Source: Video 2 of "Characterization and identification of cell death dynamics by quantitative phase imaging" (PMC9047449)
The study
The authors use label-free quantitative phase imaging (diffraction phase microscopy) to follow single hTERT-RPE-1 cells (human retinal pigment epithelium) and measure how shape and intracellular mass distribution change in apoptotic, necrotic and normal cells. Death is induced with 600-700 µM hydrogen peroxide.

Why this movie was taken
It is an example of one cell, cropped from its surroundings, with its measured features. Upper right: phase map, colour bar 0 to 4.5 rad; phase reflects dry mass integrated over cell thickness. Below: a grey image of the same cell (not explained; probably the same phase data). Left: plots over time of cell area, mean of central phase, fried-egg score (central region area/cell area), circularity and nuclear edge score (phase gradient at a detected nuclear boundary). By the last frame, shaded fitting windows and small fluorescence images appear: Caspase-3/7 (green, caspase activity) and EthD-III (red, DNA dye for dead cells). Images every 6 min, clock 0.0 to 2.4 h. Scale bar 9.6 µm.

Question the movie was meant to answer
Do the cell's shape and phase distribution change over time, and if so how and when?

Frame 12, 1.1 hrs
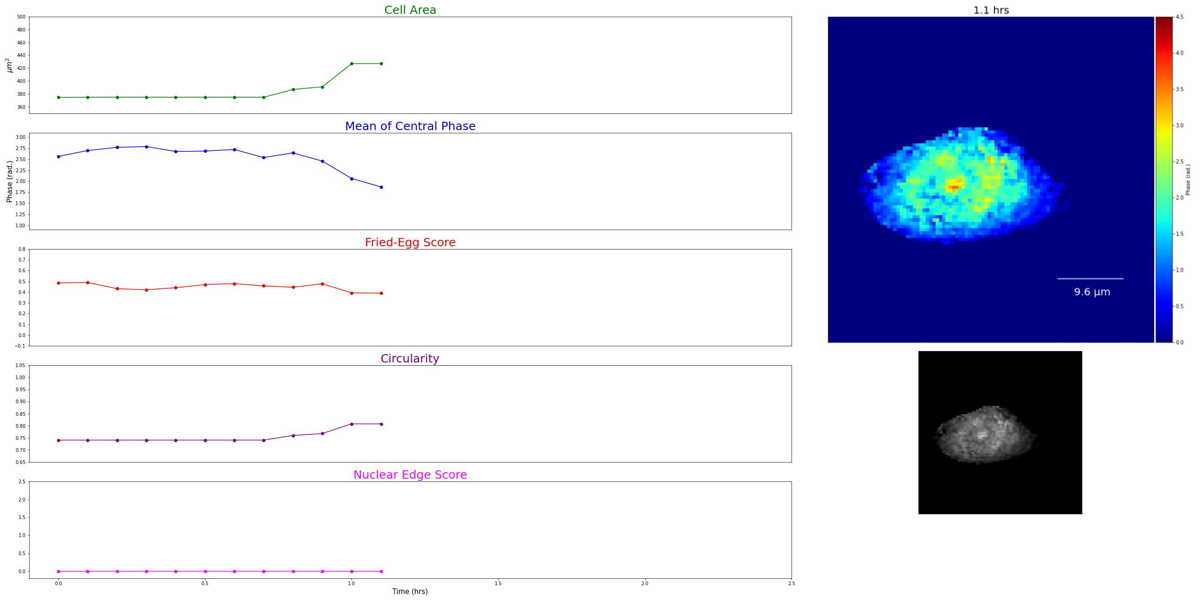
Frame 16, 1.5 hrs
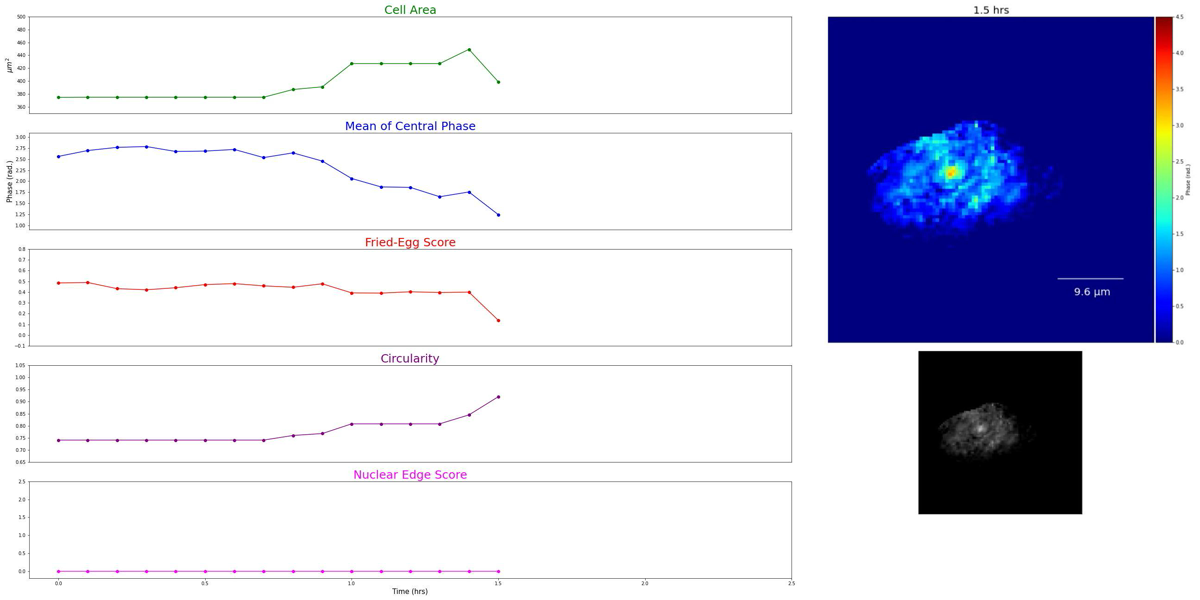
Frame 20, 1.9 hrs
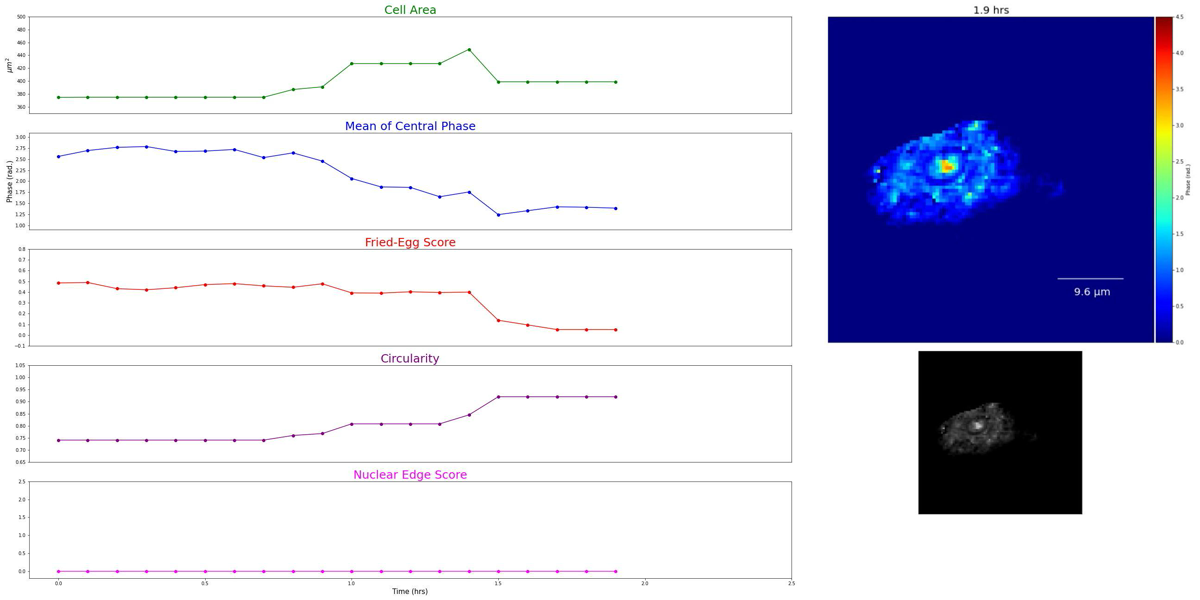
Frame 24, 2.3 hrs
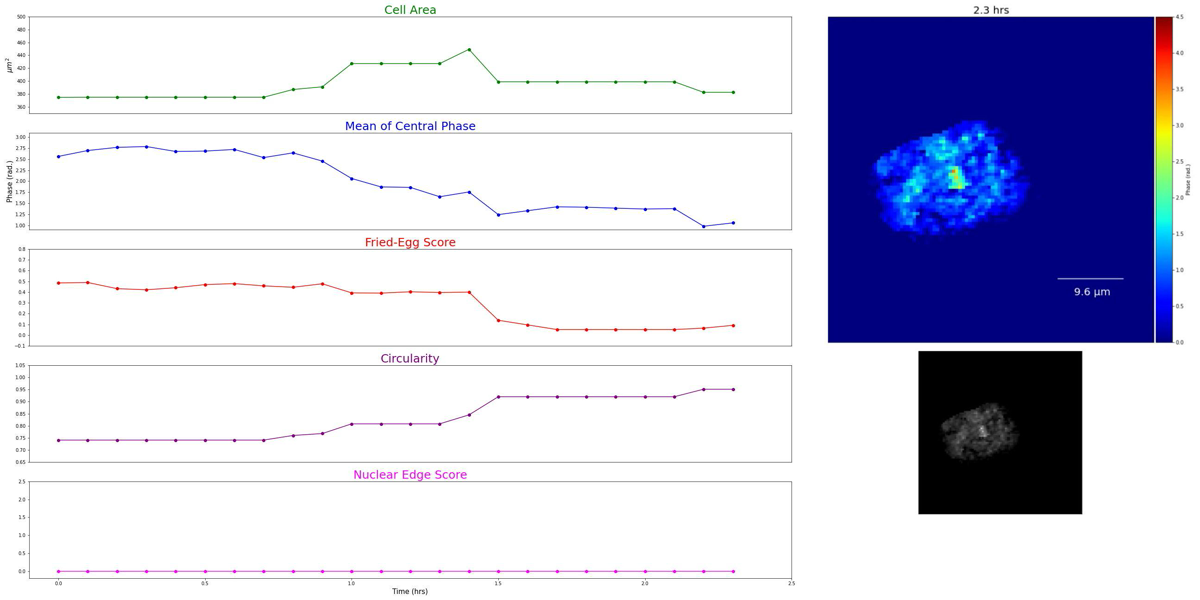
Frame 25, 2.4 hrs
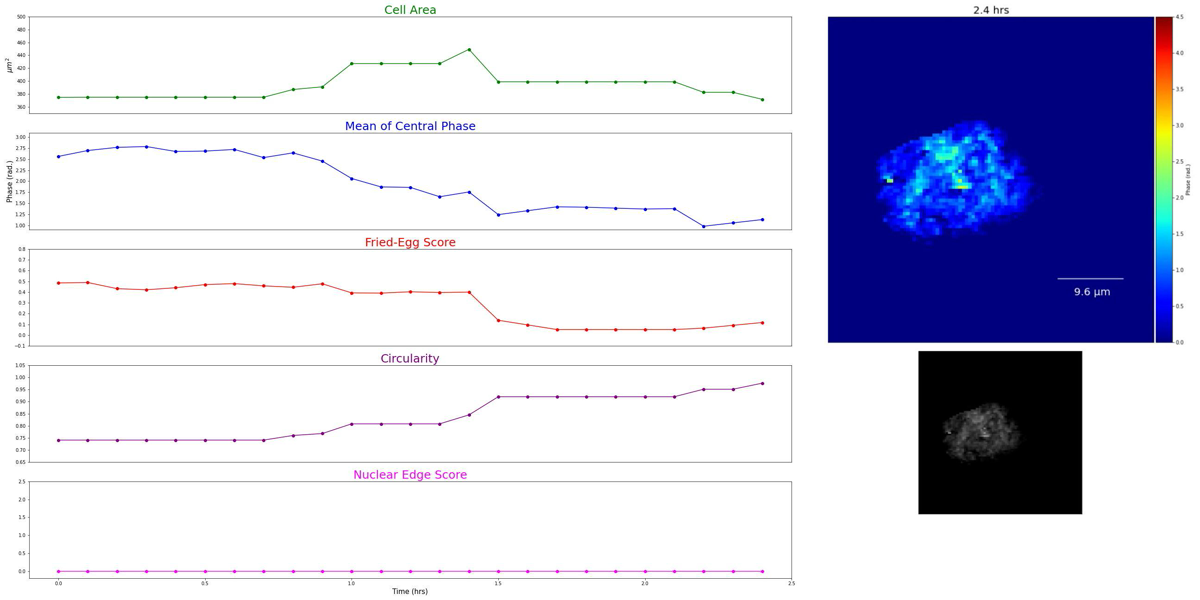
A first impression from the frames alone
The compact body keeps or regains phase while the material around it leaks away. Seen: between 1.4 and 1.5 h the surroundings fall from roughly 2 rad to below about 1 rad, yet the body stays near 3 rad and looks slightly stronger at 1.6–1.8 h (about 3.5 rad). Its excess over its surroundings therefore grows, roughly from 1–1.5 to 2–2.5 rad by eye. Phase sums everything along the light path, so a passive body with leaking material above and below it should also have dimmed. A uniform background drop would have dimmed it too. Inference: the body may have gained dry mass, compacted sideways or rounded upward during death, for example by protein precipitating onto a nucleolus as ions or oxidants enter. Alternatively it already filled most of the local height, or an unwrapping error or focus change inflated its peak. The notes treat persistence as simple retention and do not explain the rising excess.

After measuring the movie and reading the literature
Dense nuclear spot stands out during cell leakage
In one dying cell, a small dense spot inside the nucleus, possibly a nucleolus, stands out more sharply for about 40 minutes after the cell loses most of its contents and then fades, but the recording cannot show whether the spot itself takes up material.

This rests on one body in one necrotic cell. There is no nucleolar marker, focus series or second necrotic movie, so what the body is and why it brightens are untested.

The cell, treated with H2O2, ends EthD-III positive and caspase negative. Between 1.4 and 1.5 h its phase collapses. I decoded the colours into radians and tracked the body. Its surroundings fall from 1.82 to 1.03 rad. Its core holds: 3.12, then 2.88, then 3.17 rad at 1.8 h. Core excess grows from 1.30 to about 2.2-2.3 rad, a rise matched by 0 of 27 control spots in the same cell. Yet the whole body dims, from 2.79 to 2.07 rad, nearly as much as its surroundings. The contrast lasts 7 frames, then drops in all 3 that follow, beyond the first reader's window.

Did the body gain mass? The integrated excess does not detectably rise from 1.4 h (5 of 27 controls rise as much), but it does exceed the mean of 1.1-1.4 h (0 of 27). Most of that step occurs before the leak. The answer depends on one baseline frame, so it cannot be told.

The reasoning that a passive body must lose contrast is mistaken. Excess phase depends on the difference between body and surroundings, so it grows if only the surroundings leak. Excess follows surrounding phase with slope -0.36 from 0.9 to 1.8 h, and no control spot behaves so. Simple retention remains my leading account, at about half. Three results weigh against it: the relation is weak after 1.4 h; of five other granules none gained contrast cleanly; and retention does not predict the fade. Focus also remains possible: the image shifts at the collapse and at the fade, and fine relative to coarse texture rises and falls over the same period, though not most when the body is brightest. A uniform offset or wrapping error does not fit.

The body overlies the end-point EthD-III nucleus, so a nucleolus is plausible. Nucleoli are dense in RPE cells, appear as peaks in holographic phase, and gain index contrast on ATP depletion (nearest known result). H2O2 depletes ATP and releases nuclear protein in RPE cells.

The paper plots the surrounding loss but never mentions the body. Its still of this cell shows the faded stage, and two other necrotic cells show no evident compact body at thumbnail size. What is left as new is a single time course, of modest interest.

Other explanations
1. Sideways compaction or rounding at about constant excess mass, about 18%. For: core excess up 1.7-fold, width 2.3 to 1.55 µm, integrated excess not detectably changed from frame 15. Against: width was already 1.4-1.5 µm in frames 10-11 and is near the optical limit.
2. Focus or reconstruction change, about 18%, possibly on top of the others. For: image shifts about 0.5 µm between frames 15 and 16, 0.35 µm more by 17, and 0.5 µm again between 22 and 23 when the body fades; dark halo and arcs; fine/coarse texture ratio rises from about 1.2 to 1.24-1.57 in frames 16-22 and returns to about 1.2 in 23-25. Against: ratio is only 1.24-1.30 in frames 18-20, when the core excess peaks; absolute fine texture fell; other granules did not sharpen together. No focus series, so it cannot be excluded.
3. Real dry-mass gain, about 8%. For: integrated excess above frames 12-15 beyond all 27 controls. Against: the step mostly precedes the leak; not detectable from frame 15; lost by 2.4 h.
4. Uniform background offset, about 2%. Against: the frame 15-16 drop scales with phase (0.32 to 0.81 rad; low bins biased by clipping), and an offset leaves core excess at 1.30 against 1.85 seen.
5. Unwrapping error at the body, about 2%. Against: a 2π slip would give about 7 rad or a clipped hole, not a graded peak lasting 7 frames. Isolated spikes do occur elsewhere (frames 15, 21, 22), and the ragged shape in 23-25 is less secure.

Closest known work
Nearest: PMC6679011 (opened, passages): in live HeLa cells ATP depletion or transcription block raised the nucleolar index and its difference from nucleoplasm and cytoplasm. Same direction of contrast; there all compartments rise, here the surroundings fall during lysis. Left as new: only a time course of one unidentified nuclear body through one necrotic collapse, including its later fade.
- PMC11169520 (opened, passages): holography shows nucleoli as sharp optical-thickness peaks, with fibrillarin-GFP; no necrosis in the passages read.
- PMC7732746 (opened, passages): nucleoli denser than nucleoplasm and cytoplasm in HeLa and RPE cells; no death.
- PMC3877549 (opened, passages): H2O2 necrosis in RPE cells, about 90-97% ATP depletion in ARPE-19 at 300-500 µM within 3 h, HMGB1 release; no phase imaging.
- PMC6994697 (opened, passages): quantitative phase of lytic death, mass decrease; no nuclear body in the passages read.
- PMC8563764 (opened, abstract passage): TOP2 moves into nucleoli on ATP depletion, a possible route to real gain.
- PMC8413278 (opened, passages): holography of necroptosis; nothing on nucleoli in the passages read.

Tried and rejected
- First decode failed on an indexing error and colour-bar samples fell beside the bar; decoding rests on colour residuals and the standard jet map with the printed scale.
- Two EthD-III overlays used wrong bounds; corrected in a check.
- Tracking before about frame 11 is insecure because the body merges with the central maximum.
- Uniform offset and proportional fade both fail to reproduce the core.
- Added on checking: 27 control spots, 5 other granules and a texture ratio. Control spots support a body-specific rise; granules and texture ratio count against the leading account. My earlier wording that mass gain is 'not supported' is changed to 'cannot tell', because the answer depends on the baseline frame.
- Searches found no direct report of nucleolar phase contrast during necrosis.

